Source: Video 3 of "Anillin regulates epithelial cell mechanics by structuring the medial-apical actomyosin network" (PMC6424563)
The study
The authors raise or lower the level of anillin, a scaffold protein that binds actin and myosin, in the surface epithelium (animal cap) of living Xenopus laevis embryos at gastrula stage, and test what this does to the cytoskeleton and mechanics of the cells.

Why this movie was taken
It is a live view of F-actin at the apical surface in a mosaic embryo. All cells express Lifeact-GFP, a probe for F-actin. Only some cells also overexpress anillin tagged with 3xmCherry; cells without mCherry signal serve as controls in the same field. Two greyscale panels show the same field side by side: Anillin-3xmCherry on the left, Lifeact-GFP on the right. Confocal imaging; no drug or laser cut is described for this movie. The printed clock runs from 0 to 1185 s, about 20 min; the frame interval is not stated (about 15 s if the roughly 80 distinct frames are evenly spaced). Scale bar 10 µm.

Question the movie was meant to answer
How is F-actin arranged at the apical surface, and how does it behave over time, in cells with and without extra anillin?

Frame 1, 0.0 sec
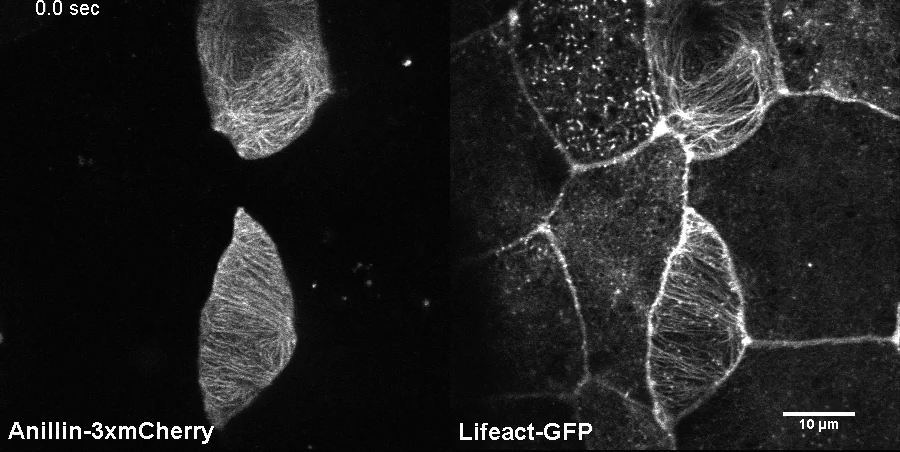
The gastrula's surface epithelium is a sheet of cells held together at their apical edges, where actomyosin runs along the junctions and a thinner medial-apical actin network spans the surface between them. Together these arrays carry tension across the sheet while the embryo changes shape. Anillin, best known for organising the cytokinetic ring, binds F-actin and myosin II, so extra anillin could shift how actin is divided between junctions and medial cortex. The mosaic lets us compare high-anillin cells with neighbours at normal levels.

Already at time zero the two anillin-overexpressing cells carry a medial-apical array of long F-actin fibres, and Anillin-3xmCherry forms a similar fibrous pattern. In the spindle-shaped lower cell, the fibres lie roughly parallel across the short axis, many reaching from junction to junction; in the upper cell they curve around a sparser centre. Most control cells show F-actin mainly at junctions and vertices, with only a faint medial haze. One control cell beside the upper anillin cell instead bears short, bright actin rods and dots, probably microvilli or similar apical protrusions, so control surfaces vary too. Anillin probably bundles or stabilises the fibres, but one frame cannot show their turnover or whether they bear tension.

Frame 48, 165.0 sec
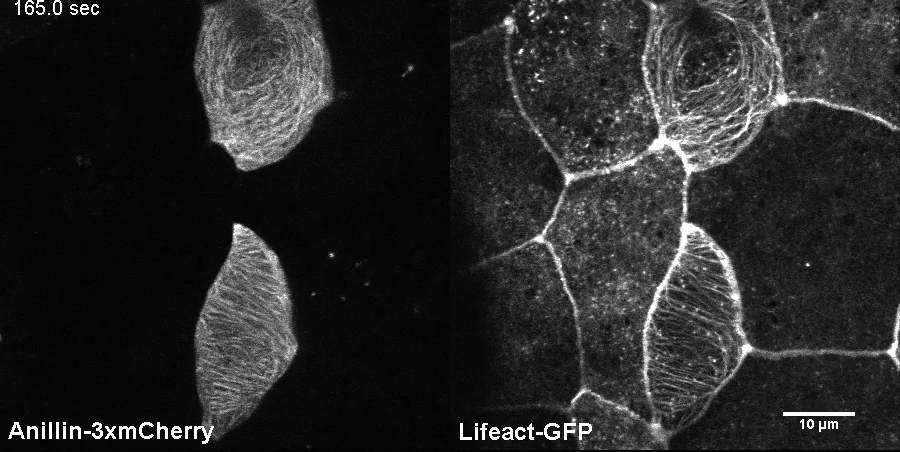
Both anillin-rich cells keep their medial-apical arrays for nearly three minutes, so the fibres are a lasting organisation of the cortex rather than a brief pulse. In the spindle-shaped cell the fibres still span from junction to junction across the short axis, with Anillin-3xmCherry in the same pattern. Individual filaments may still be turning over; Lifeact cannot show that.

The upper anillin cell's array does reorganise: fibres that ran obliquely toward one side now arc around the sparse centre in a whorl, clearest from about 135 s, and Anillin-3xmCherry follows. Sliding and realignment of crosslinked bundles, perhaps driven by myosin, could do this, but a change of optical plane through the domed surface may contribute.

In the adjacent control cell, the rods and dots fade steadily to fine puncta. The microvilli may be shortening, but junctions at the lower edge sharpen as well, so a focal shift is at least as likely. No control cell builds a comparable fibre array.

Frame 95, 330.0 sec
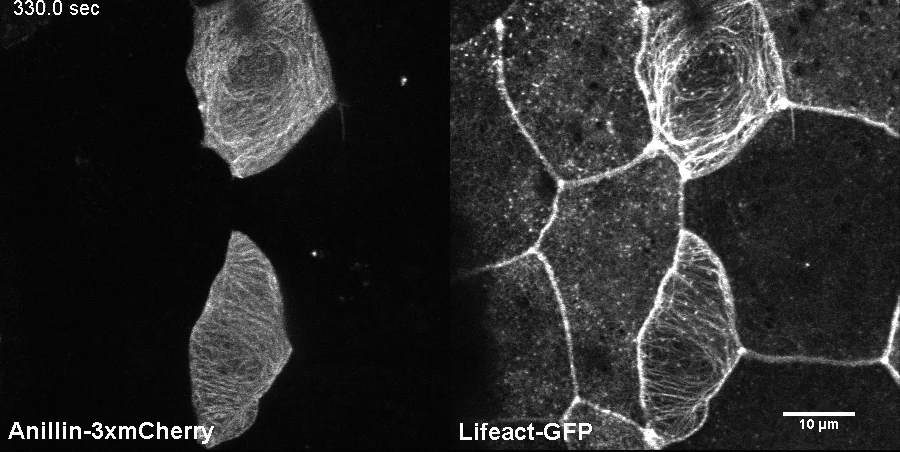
The medial-apical arrays in both anillin-rich cells persist but are not static: over these minutes their fibres gather and bend. In the upper cell, fibres between the whorl and the junctions draw together into thick curved bundles converging near a vertex, conspicuous by 270 to 300 s, while finer curved strands remain around the sparse centre. Bundle coalescence, with myosin pulling and anillin crosslinking, is a plausible cause, though myosin is not labelled here; purified anillin can also slide and contract actin bundles without any motor (PMC8319318).

In the spindle-shaped cell, fibres stay transverse in the upper half but become looser and more curved below, where the adjoining edge bows outward and gains a notch. That edge may be yielding to uneven tension, but neighbours or surface curvature could also deform it. By 330 s a thin process carrying both markers extends from a vertex of the upper cell.

In the adjacent control cell, dots brighten again near its lower junction around 195 to 240 s, then dim, suggesting turnover of small protrusions. Control cells still build no fibre array.

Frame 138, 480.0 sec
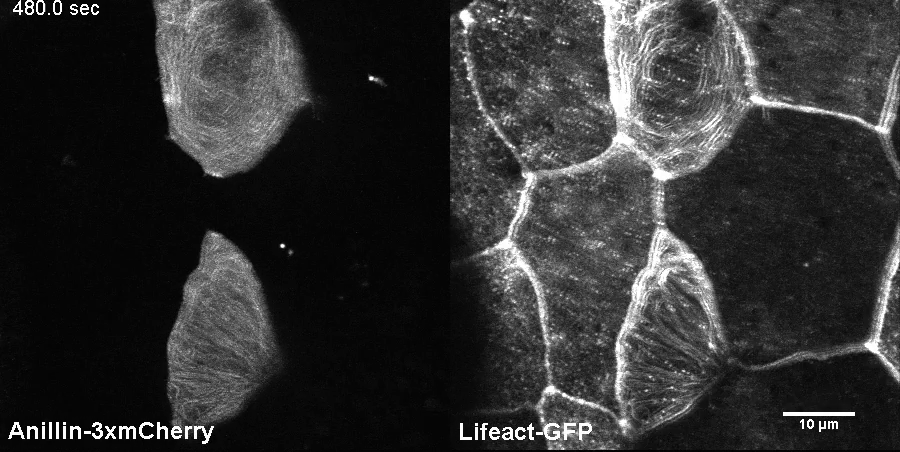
The spindle-shaped anillin cell re-aims its medial-apical array toward one corner. From about 390 to 405 s its mostly transverse fibres draw into a fan, with Anillin-3xmCherry following. The fan does not yet end exactly on the vertex where a control-control junction meets the cell: lower fibres converge on the adjoining edge 2 to 3 µm from it, while the upper ones curve along the long edge toward it. The notched lower edge straightens as this happens. Contractile bundles anchored near the vertex could do both, although myosin is unlabelled. From 450 s that corner dims in both markers, so it may be pulled below the focal plane, which hides the fibre ends. The control-control junction beyond it turns wavy, which fits a local loss of tension or shortening along its length, but this is not a force measurement.

The upper cell keeps its whorl while its thick bundles loosen into more evenly spaced arcs, and its vertex process shrinks to a stub by 480 s.

The sheet shifts increasingly fast toward the control cells on one flank of both anillin cells; at 480 s this motion doubles junctions and streaks control-cell puncta, so these are not new fibres.

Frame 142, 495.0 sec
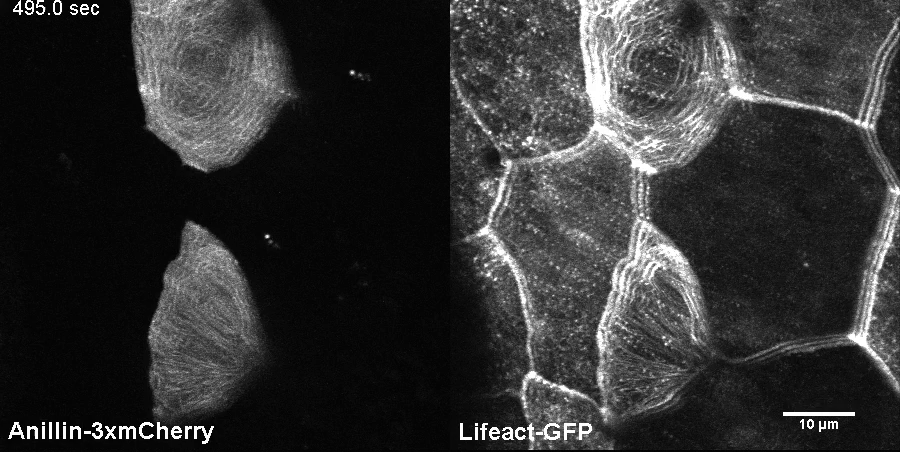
The sheet is largely carried as a unit, and the cells scarcely remodel over these 15 s. Both anillin-rich cells, their control neighbours and even the isolated mCherry-bright specks move about 2 to 3.5 µm the same way, while the outlines and neighbour contacts stay essentially unchanged. That points to the embryo rolling or the whole tissue sliding, rather than one cell pulling its neighbours.

The medial-apical arrays survive this ride intact. The spindle-shaped cell keeps its fan converging toward the dim corner, in both Anillin-3xmCherry and F-actin, and the upper cell keeps its whorl, so the arrays travel with their own cell surfaces. This fits a crosslinked cortex anchored to the junctions, though it does not show how fast filaments turn over. The doubled and tripled junctions occur between control cells too, so they are motion during acquisition, not new junctional actin cables.

Puncta in the upper control cell look rounder and more distinct, but motion and focus could explain this without protrusion growth.

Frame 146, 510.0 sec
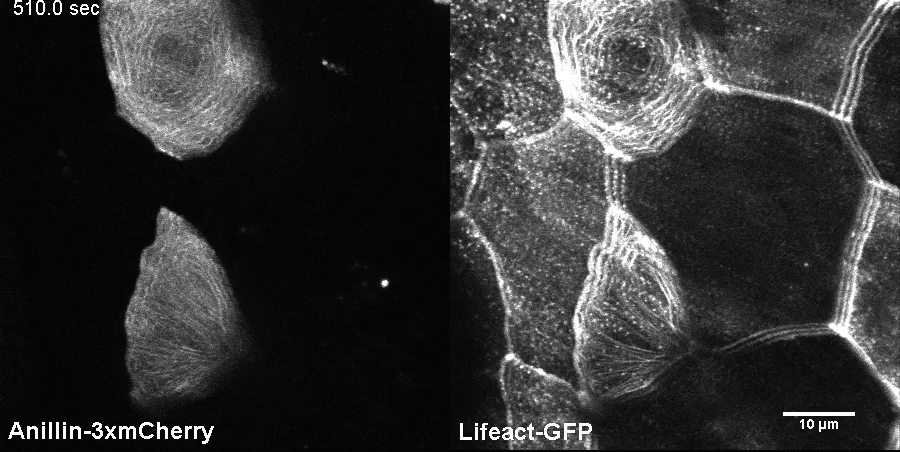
The sheet is still carried in one direction, somewhat faster than over the previous interval and not quite evenly. The upper anillin cell moves about 4 to 4.5 µm in 15 s, while the fan vertex and the lower control junctions move about 3 to 3.5 µm. Neighbour contacts persist, so this favours rolling of a curved surface or a mild stretch within a whole-tissue movement. Tripled, beaded junctions still reflect that motion.

The anillin-rich arrays keep their distinct geometries. The spindle-shaped cell's fan still converges toward the dim corner in both markers, with no sign of returning to transverse fibres. The upper cell's arcs appear more nearly concentric around its sparse centre, most clearly in F-actin, and both markers brighten there by about a tenth. Fibres may be tightening, realigning or thickening, but one interval of fast movement cannot separate that from focus and motion.

In the upper control cell, actin puncta look brighter and coarser as its junction with the control cell below becomes fainter and patchier. Probably the imaged plane now lies higher, among apical protrusions; junctional actin loss is not established.

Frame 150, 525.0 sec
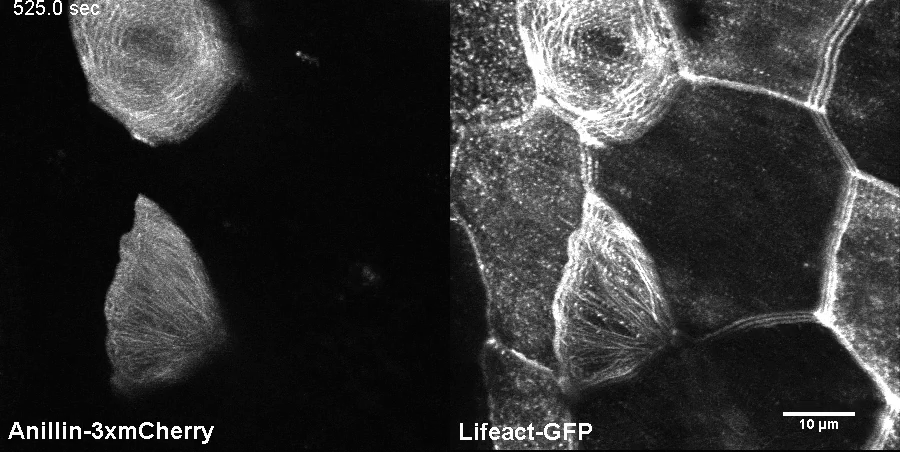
The spindle-shaped anillin cell's medial-apical array now looks almost wholly organised around one vertex. In both Anillin-3xmCherry and F-actin, fibres radiate from that dim vertex to much of the opposite edge, including further up the cell than at 510 s, while the tip keeps its steeper strands. The opposite edge looks scalloped, but the same motion that beads the junctions multiplies its outline, so this is not evidence of uneven bundle pulling.

The sheet still drifts the same way, unevenly: the upper anillin cell moves about 4 µm, the fan vertex about 3 µm, and control vertices around the large control cell 2.8 to 3.7 µm. Neighbour contacts persist, so a curved surface rolling or mild tissue strain are both possible. Several junctions are less widely tripled, suggesting that motion is slowing.

The upper cell keeps its whorl while its F-actin brightens by another tenth and Anillin-3xmCherry by less; the large control cell does not brighten. Actin may be building up there, or the whorl may be coming into better focus. Its separate outer F-actin strands may partly be motion copies, so I would not count new bundles. Control cells still show puncta or haze, without a comparable array.

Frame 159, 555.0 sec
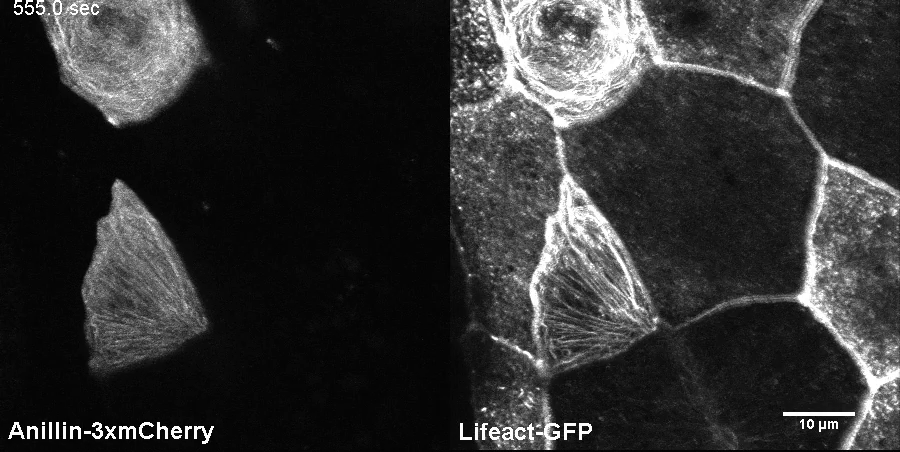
The spindle-shaped anillin cell keeps its medial-apical array anchored close to one vertex, and this looks like real cortical organisation rather than a motion effect. As drift slows and most junctions resolve into single lines, its long, nearly straight fibres can be followed in both markers to within 1 to 2 µm of that vertex, which is now sharper and no longer dim. The earlier dimming was therefore probably focal. The opposite edge keeps one notch but has lost most of its scalloping.

The upper cell keeps its whorl, with outer strands now resolved as fewer, thicker arcs; bundles may be merging, but loss of motion copies also contributes. Since 480 s its F-actin has brightened by about 40% and its Anillin-3xmCherry by about 25%, while the large control cell has not changed. That suggests actin is accumulating in the anillin-rich cortex, unless the domed surface has simply come into the focal plane.

The upper cell moves about 4.5 to 5 µm, the fan vertex about 3 µm, and the junction linking the anillin cells appears 0.5 to 1 µm longer, fitting rolling or mild stretch.

In the control cell below, a faint, blurred pair of F-actin lines running from the fan vertex becomes clearer by 555 s. It looks more like a cell boundary or fold below focus than cortical fibres; there is still no dense array.

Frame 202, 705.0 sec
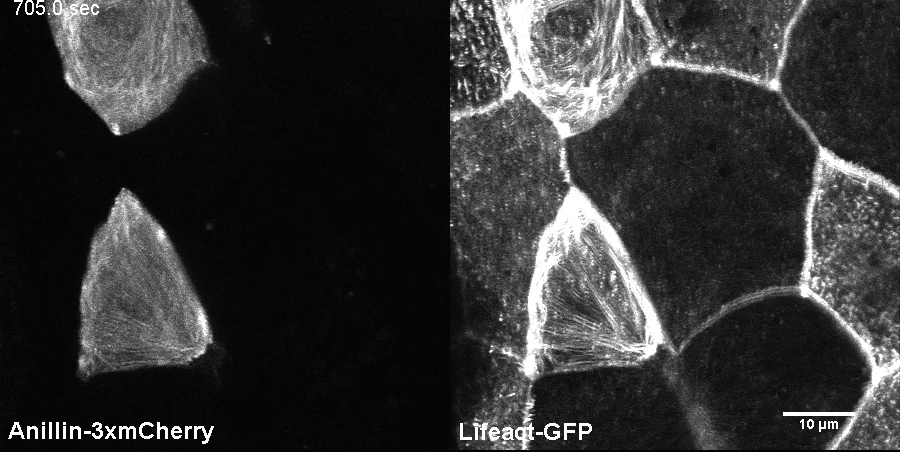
The spindle-shaped anillin cell gains F-actin and spreads. Its Lifeact signal climbs by about a quarter, more along the rim than across the medial surface, but both brighten, so actin is not simply leaving the fan. F-actin thickens from about 600 s along the notched edge, then at the tip and along the opposite edge. Anillin-3xmCherry rises only slightly and becomes relatively richer at the edge, especially near the fan vertex. The large control cell's signal and its junctions do not change comparably. Local actin assembly or stabilisation by anillin is the likely cause, but a tilted side wall could thicken the band.

The cell's apical outline enlarges by about 12%, while the large control cell's area stays the same. Its notch smooths out and its base levels while the adjoining control-control junction arches more; tip and fan vertex separate by 1 µm or less. A simple contraction of the fan would not enlarge the surface, so the neighbours may be stretching this cell, or it may be flattening.

The fan stays clearly focused on its vertex to at least 675 s; at 705 s, as drift resumes, its fibres look finer and less sharply aimed. The upper cell's whorl holds until about 630 s, then loosens, with straighter strands along one side.

Beyond the fan vertex a broad, blurred F-actin band appears, overlapped by faint Anillin-3xmCherry, more likely a tilted wall or fold than cortical fibres.

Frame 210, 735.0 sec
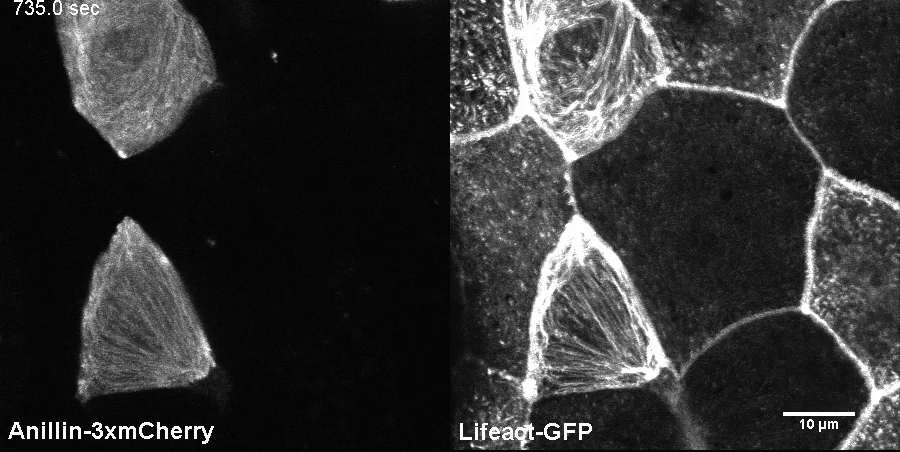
The spindle-shaped anillin cell keeps its medial-apical fan. By 735 s, as motion-doubled junctions return to single lines, long, nearly straight fibres again converge on the fan vertex in both Anillin-3xmCherry and F-actin, and more of them run up toward the tip. Recovery this fast suggests that motion and blur had hidden intact fibres at 705 s. The F-actin perimeter band is real but now resolves partly into separate strands, so bundles probably run along the junction alongside the fan. Total F-actin in the cell eases by about a tenth.

The sheet moves about 2.5 to 4 µm, roughly along the line from the upper to the lower anillin cell, and slows in the second half. The spindle's tip outpaces its base, shortening the cell by about 1 µm while its apical area stays almost the same. The fan could be contracting along its length, but tilt or scanning distortion could do the same.

The upper cell keeps strands around its sparse centre, with long parallel fibres along one side. Control cells retain puncta, rods or haze without a comparable array, and the control-control junction stays arched.

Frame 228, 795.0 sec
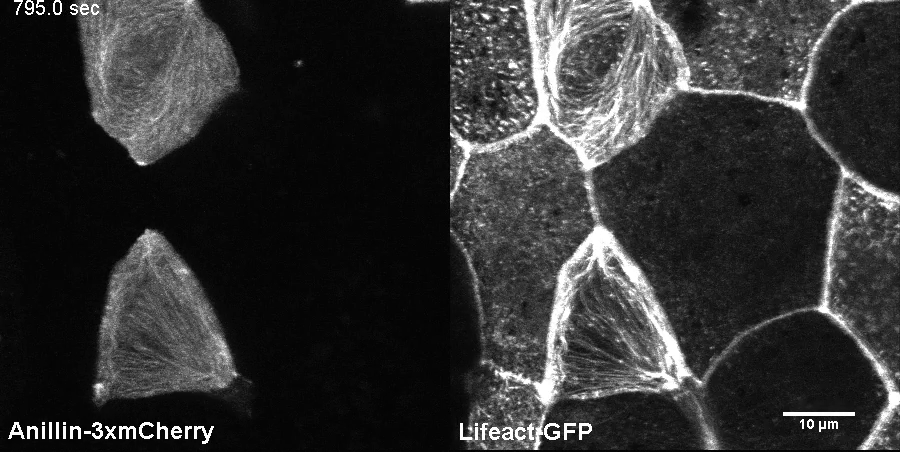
The spindle-shaped anillin cell keeps F-actin both in a medial-apical fan and in a thick perimeter band, but the balance within the fan changes. Its lower fibres still run straight to the fan vertex, while those toward the tip become sparser and more curved, and short, thick bundles at the tip resolve into strands splaying along both edges. Upper fan fibres may be slackening or joining the perimeter; Anillin-3xmCherry still follows the fan but shows this less clearly.

The cell becomes about 0.7 µm shorter and about 1 µm wider at its base, with almost no change in apical area, so it is changing shape rather than constricting. The junction linking the anillin cells lengthens by roughly 0.5 µm and loses its small side spikes. The tip could be pulling on that junction, although continued drift and surface tilt could contribute.

In the upper cell, the straight parallel fibres bend into wavy arcs and the whorl becomes clearer again, suggesting a flexible, lasting network. The band beyond the fan vertex sharpens, supporting a tilted boundary. Control cells still lack such arrays.

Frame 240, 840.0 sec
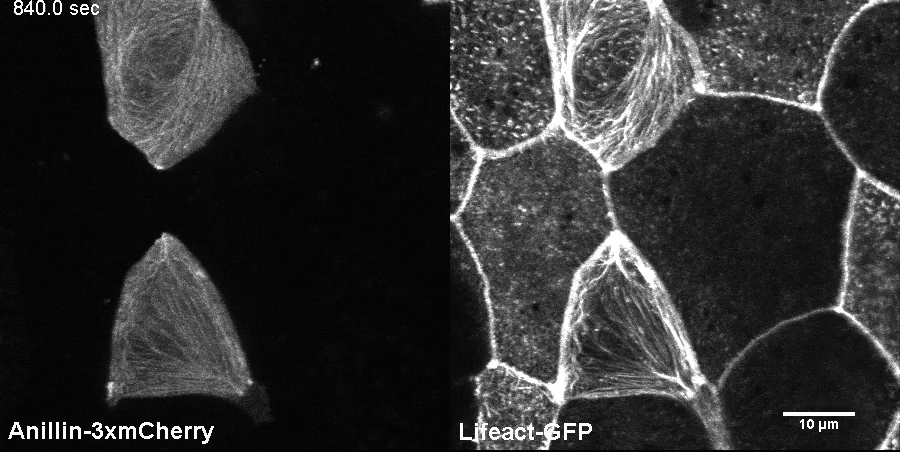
The spindle-shaped anillin cell keeps remodelling its medial-apical fan, as its lowest fibres draw into thicker bundles running along the base to the fan vertex. The fibres above them curve more steeply from the tip, leaving the area beside the opposite edge sparser. At the tip, short thick bundles open into a clearer, root-like branching, while Anillin-3xmCherry keeps the curved fan but shows this branching poorly. Crosslinked fibres could be zipping together, although their turnover cannot be seen.

The cell becomes broader at its base by about 0.5 µm, but the junction linking the anillin cells barely lengthens, so there is little new evidence that the tip is pulling on it.

The upper cell keeps its whorl, and its wavy arcs separate into more distinct strands, probably helped by slower drift. Anillin cells, control junctions and an mCherry speck shift together by about 2 to 3 µm, opposite to the movement near 480 s.

Faint Anillin-3xmCherry beyond the fan vertex overlaps the start of the F-actin band, suggesting that part of it is this cell's tilted side wall. Control cells still lack such arrays.

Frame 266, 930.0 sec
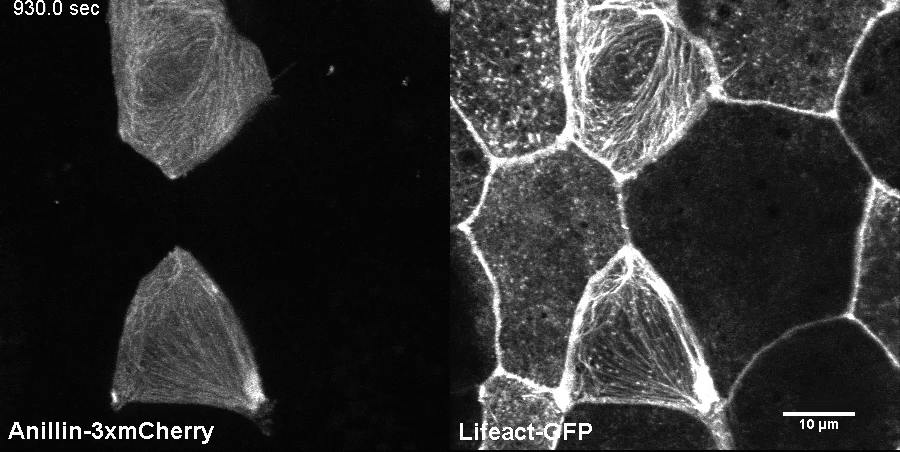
The spindle-shaped anillin cell concentrates anillin and F-actin at its fan vertex and along the adjoining edge, most clearly from 915 s. Bundle ends may be gathering there, or actin and anillin may be accumulating. Because the faint side wall and F-actin band beyond the vertex also look smaller, that wall tilting into the imaged plane could contribute. Meanwhile the thick base bundles give way to finer, more evenly spaced fibres, so the zipping suggested in the last note was not lasting. The tip keeps its root-like strands.

The upper cell sends out a thin process from its vertex near the large control cell, visible by 885 s and about 4 µm long by 930 s. Both markers label it, as in the earlier process, fitting an actin-based protrusion or retraction fibre. Its whorl persists while strands near the lower vertices become shorter and wavier; drift brings more of its upper arc into view.

The adjacent control cell's rods and puncta change brightness and position, consistent with protrusion turnover, without forming a fibre array.

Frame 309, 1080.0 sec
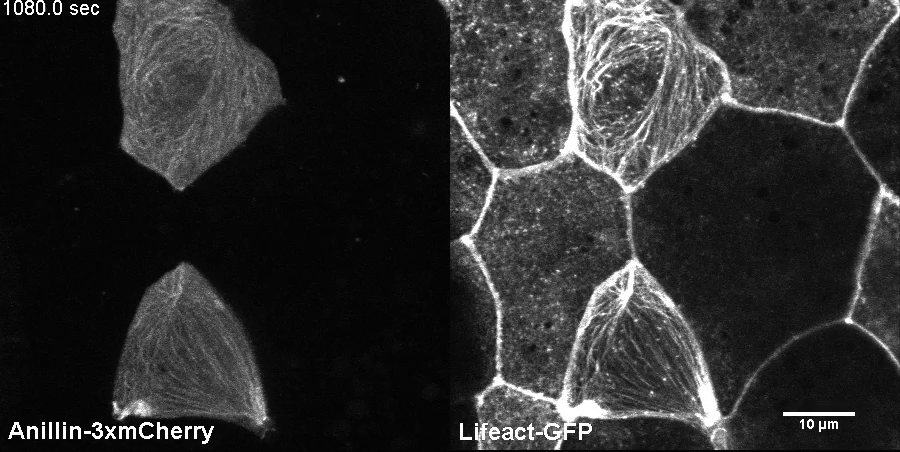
The spindle-shaped anillin cell builds a new actin-anillin focus beside the base vertex opposite the fan vertex. A small F-actin bump is visible by about 1035 s, Anillin-3xmCherry then collects in it, and by 1080 s both markers form a bright knob about 4 µm long, with anillin about three times the cell's average. Meanwhile the anillin that had gathered at the fan vertex peaks near 960 s and has partly faded by 1035 s, so accumulations at this cell's corners come and go over a minute or two. The knob could be a local burst of Rho-driven actomyosin assembly or a small membrane bulge; active Rho and membrane are not labelled here.

The same cell's tip strands gather into a thicker trunk, and its fibres now run more steeply between tip and base. F-actin still marks the fan vertex, so the array is being re-aimed rather than lost.

The upper cell's process is gone by 1080 s. Its whorl persists, with a thick, kinked strand beside the sparse centre that suggests buckling or slack.

Control rods and puncta fade gradually while junctions stay sharp, fitting shorter protrusions or a slight focal shift.

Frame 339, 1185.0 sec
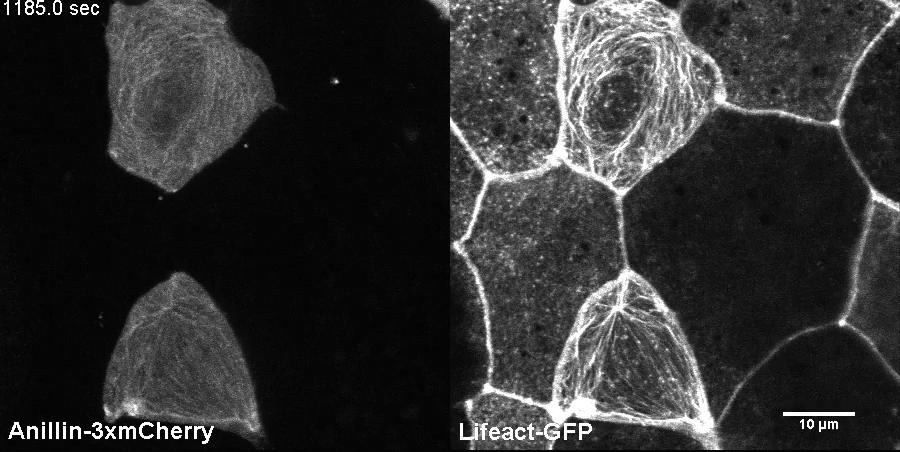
The spindle-shaped anillin cell converts its tip trunk into a branching node. From about 1125 s the thick trunk thins, and by 1185 s fibres converge about 5 µm inside the tip, then spread down toward the base and out to both edges, with Anillin-3xmCherry outlining the same branches. Crosslinked bundles may be splaying under pull from several sides. The tip becomes blunter, the cell shortens by less than 1 µm and the junction linking the anillin cells lengthens similarly, while apical area does not change; tilt could explain changes this small.

The basal knob goes on gaining anillin until about 1125 s, then loses roughly a sixth of it by 1185 s, still about three times the cell's average; its F-actin stays bright throughout. The focus has now lasted about 150 s, so it is a sustained accumulation rather than a flicker, but assembly and a membrane bulge or fold cannot be told apart.

The upper cell loses its kinked strand by about 1140 s and reforms smoother concentric arcs, while straight fibres on one side turn wavy. A short vertex process reappears.

Control puncta flicker without forming fibres. Over 20 min, then, only the anillin-rich cells keep dense medial-apical arrays, which persist while their geometry keeps changing.

